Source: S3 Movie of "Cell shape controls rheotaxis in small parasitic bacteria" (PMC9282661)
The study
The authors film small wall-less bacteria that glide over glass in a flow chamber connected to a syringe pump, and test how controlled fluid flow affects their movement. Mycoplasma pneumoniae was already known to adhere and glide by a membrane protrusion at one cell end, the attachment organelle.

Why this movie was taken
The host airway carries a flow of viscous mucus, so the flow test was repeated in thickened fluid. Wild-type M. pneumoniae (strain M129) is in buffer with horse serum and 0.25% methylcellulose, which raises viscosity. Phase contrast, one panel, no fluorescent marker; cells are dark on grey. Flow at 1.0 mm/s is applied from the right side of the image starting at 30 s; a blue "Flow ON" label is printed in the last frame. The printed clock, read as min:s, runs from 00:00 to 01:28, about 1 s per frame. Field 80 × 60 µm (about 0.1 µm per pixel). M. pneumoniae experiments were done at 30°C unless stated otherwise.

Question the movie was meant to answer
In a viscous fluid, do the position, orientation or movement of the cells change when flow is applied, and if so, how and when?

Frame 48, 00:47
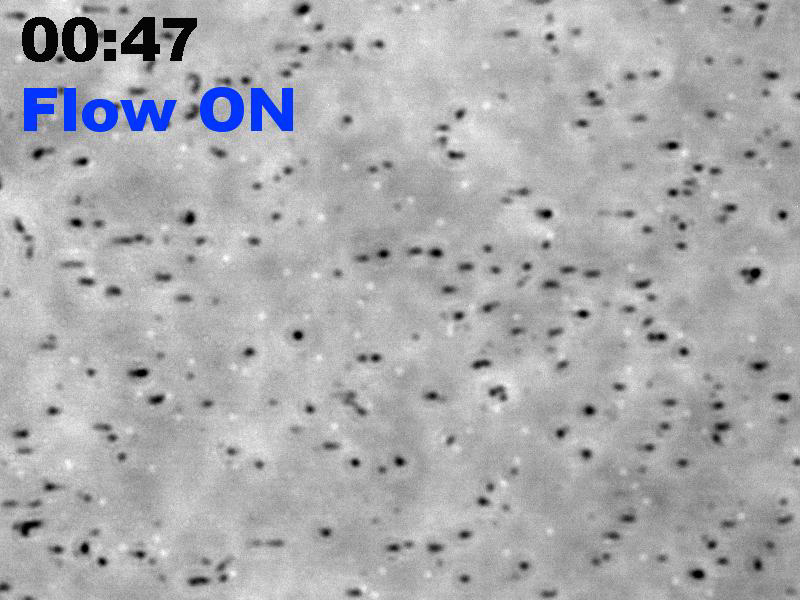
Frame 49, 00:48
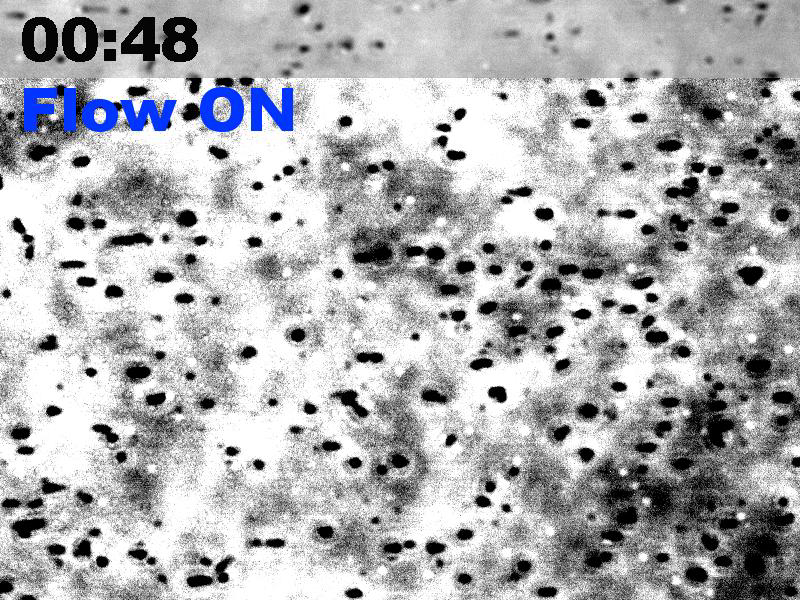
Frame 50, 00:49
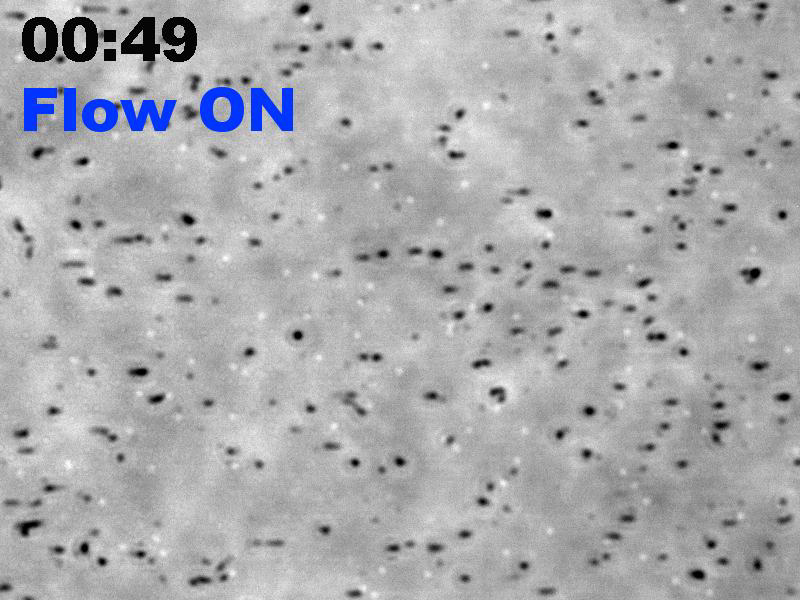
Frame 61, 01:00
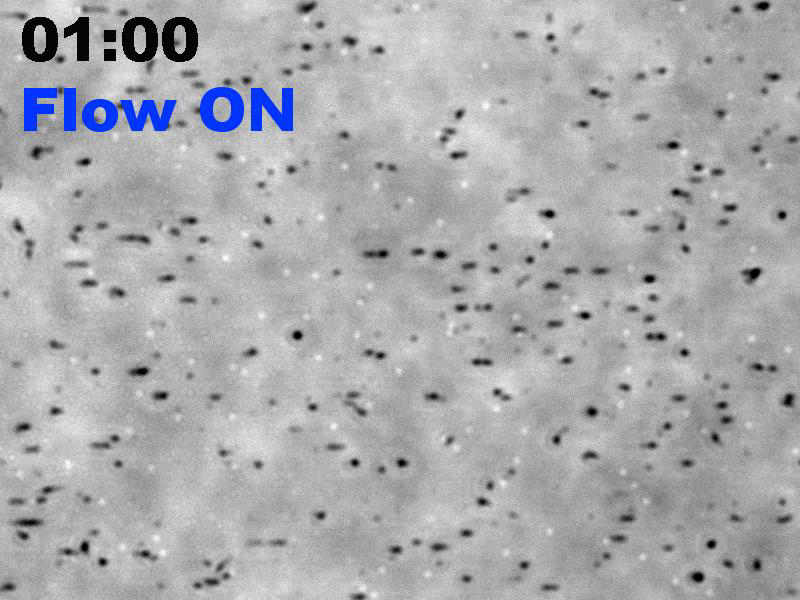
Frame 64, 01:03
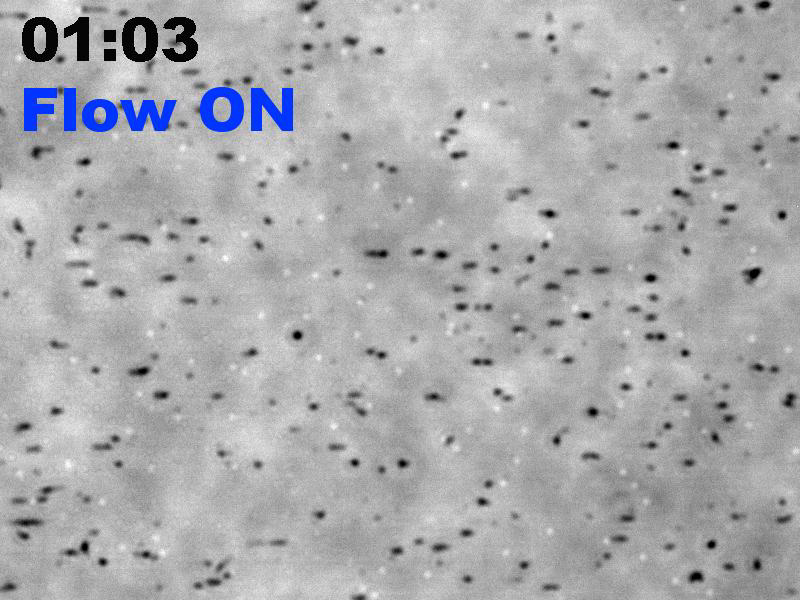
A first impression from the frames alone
Under viscous flow the bound population becomes one-way: many cells creep toward the flow source and almost none go downstream. Frames: from 01:03 to 01:28 more than half of the tracked cells gain over 0.3 µm upstream and almost none lose ground. The round cell and the fixed bright spots stay put, so the image is not drifting. Established: drag cannot push a cell upstream, so the motion needs a motor, and M. pneumoniae glides organelle-first. Inference: flow acts as a passive steering cue, because the rear swings downstream around an anchored organelle (weathervane rheotaxis). The near absence of downstream slip also suggests that the adhesin bonds hold better when the rear is pulled backward, a ratchet-like grip. Directional binding has been reported for the distantly related Mycoplasma mobile, but nothing in this movie tests it directly.

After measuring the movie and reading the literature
Flow steers viscous-fluid mycoplasmas upstream, as already published
When thickened fluid flows over gliding Mycoplasma pneumoniae, most elongated attached cells line up with the flow and about half of all tracked objects (105 of 223) creep slowly toward its source while 7 move back, which is the result the paper itself reports; the added idea of a one-way grip is not tested by the movie.

Mycoplasma pneumoniae glides on glass with its attachment organelle in front (established). The first reader saw that, in thickened fluid under flow, bound cells creep toward the source and almost none go downstream. The pixels confirm this in this movie.

What cannot be tested here: which pole carries the organelle, what non-gliding cells would do, and whether bonds hold better backward than forward. Every statement about cause is therefore inference.

Before flow, 46 of 155 objects move one way and 54 the other, so the tracker is unbiased. With flow on, frames 66-89 give 105 upstream and 7 downstream of 223. 'More than half' is too generous for all objects in that window (47%); it holds for aligned elongated cells, 74 of 104 with one going back. A stuck round cell moves only 0.2 px from frame 47 to 89, and correcting for stuck objects leaves 110 versus 7. Two corrupt frames were skipped.

Climbing goes with alignment. Elongated objects within 20° of the flow rise from 22% of 141 to 73% of 151; 1 of 10 cells at 60° or more climbs, though so do 26 of 95 round objects. Which comes first is hidden by defocus after flow onset. Drag cannot push cells upstream, so gliding must be at work (inference from established physics).

The bias repeats in S1 (152 up, 21 down), S2 (35, 1) and M. mobile in S6 (30, 0). It fails in S4, the only other viscous movie opened: against a stuck cell, 26 of 81 objects slip downstream and none climbs; another correction gives 24 down and 5 up. S4's caption says positive rheotaxis, but the text and Fig 3B class most of those cells as detached. The lack of slip is thus not general to viscous flow.

The ratchet claim is unsupported here. Forward-only gliders facing upstream, held by symmetric bonds stronger than drag, would look the same. Stronger backward holding was measured in M. mobile and suggested for M. pneumoniae.

The source paper reports the observation. Fig 3A plots upstream tracks in 0.25% methylcellulose, 3B gives about three quarters rheotactic and few dragged, 3C about 0.04 µm/s. My values are lower (47% of all objects; movers 0.03 µm/s), plausibly because I counted every dark object. The Discussion gives the weathervane mechanism and mentions catch bonds.

Verdict: real, and what the movie was made to show. Weathervane steering is the best reading; the ratchet is untested and already suggested in print.

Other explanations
(1) Directional or catch-bond grip as an added cause: about 10% that it contributes measurably here; not exclusive of the main reading. For: backward detachment force is higher in M. mobile. Neutral: no forward pull is filmed; a strong symmetric bond predicts the same data. Limiting: in S4, bound cells creep downstream (26 of 81, 0 up); S4 changes viscosity and speed together, so it does not exclude catch bonds.
(2) Drift: under 2%. Round cell and stuck-object mode still in frames 47-89.
(3) Selective loss of sliding cells: about 4% as main cause. 17 of 224 objects vanish; track loss is larger (74 of 297). Loss cannot create upstream gain.
(4) Centroid shift from rotation or elastic recoil: under 5%. For: alignment was still rising from 60% to 73% between frames 47 and 55. Against: it is flat at 71-73% from frame 66 to 89, while mean upstream motion continues at 0.014 µm/s.
(5) Active flow sensing: under 3%; not needed, not tested.

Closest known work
Nearest: PMC9282661 (source, opened): same movie, observation and mechanism, and catch bonds raised. Nothing is left as new in the observation or the steering explanation. For the ratchet idea, PMC4937208 (opened in passages): M. mobile detaches more easily forward (20.0 pN) than backward (35.3 pN), and directed binding 'may be involved in M. pneumoniae gliding also'; differs in species and in using optical tweezers. PMC8498583 (opened in passages): M129 stall force 23.7 pN, earlier model of 'directed detachment of feet'; no flow. PMC12393216 (opened in passages): Thermus thermophilus crawls upstream by type IV pili. A 2023 review 'Rheotaxis in Mycoplasma gliding' and upstream twitching of Pseudomonas (PMC3388212) were seen only in its reference list, not opened.

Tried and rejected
Stage drift (rejected: round cell, stuck-object mode). Bright spots as proof of no drift (rejected as a control: nearly still in S4 while a stuck cell moves). Raw S4 tracks: the pre-flow control is itself biased by drift (60 up, 19 down of 124), so only stuck-cell-referenced tracks are used; only the 44-60 window is large (n=81), later windows have n=5-10 with 0-1 up and 2-3 down. Survivor bias (17 of 224 vanish). Backward-step statistics as a ratchet test: rejected, steps over 1 px in frames 66-89 are nearly symmetric (2.3% up, 1.9% back of 5590), mostly noise. 'Steering precedes climbing': dropped, because defocus hides the order. A check returned nothing and was rerun as checks.

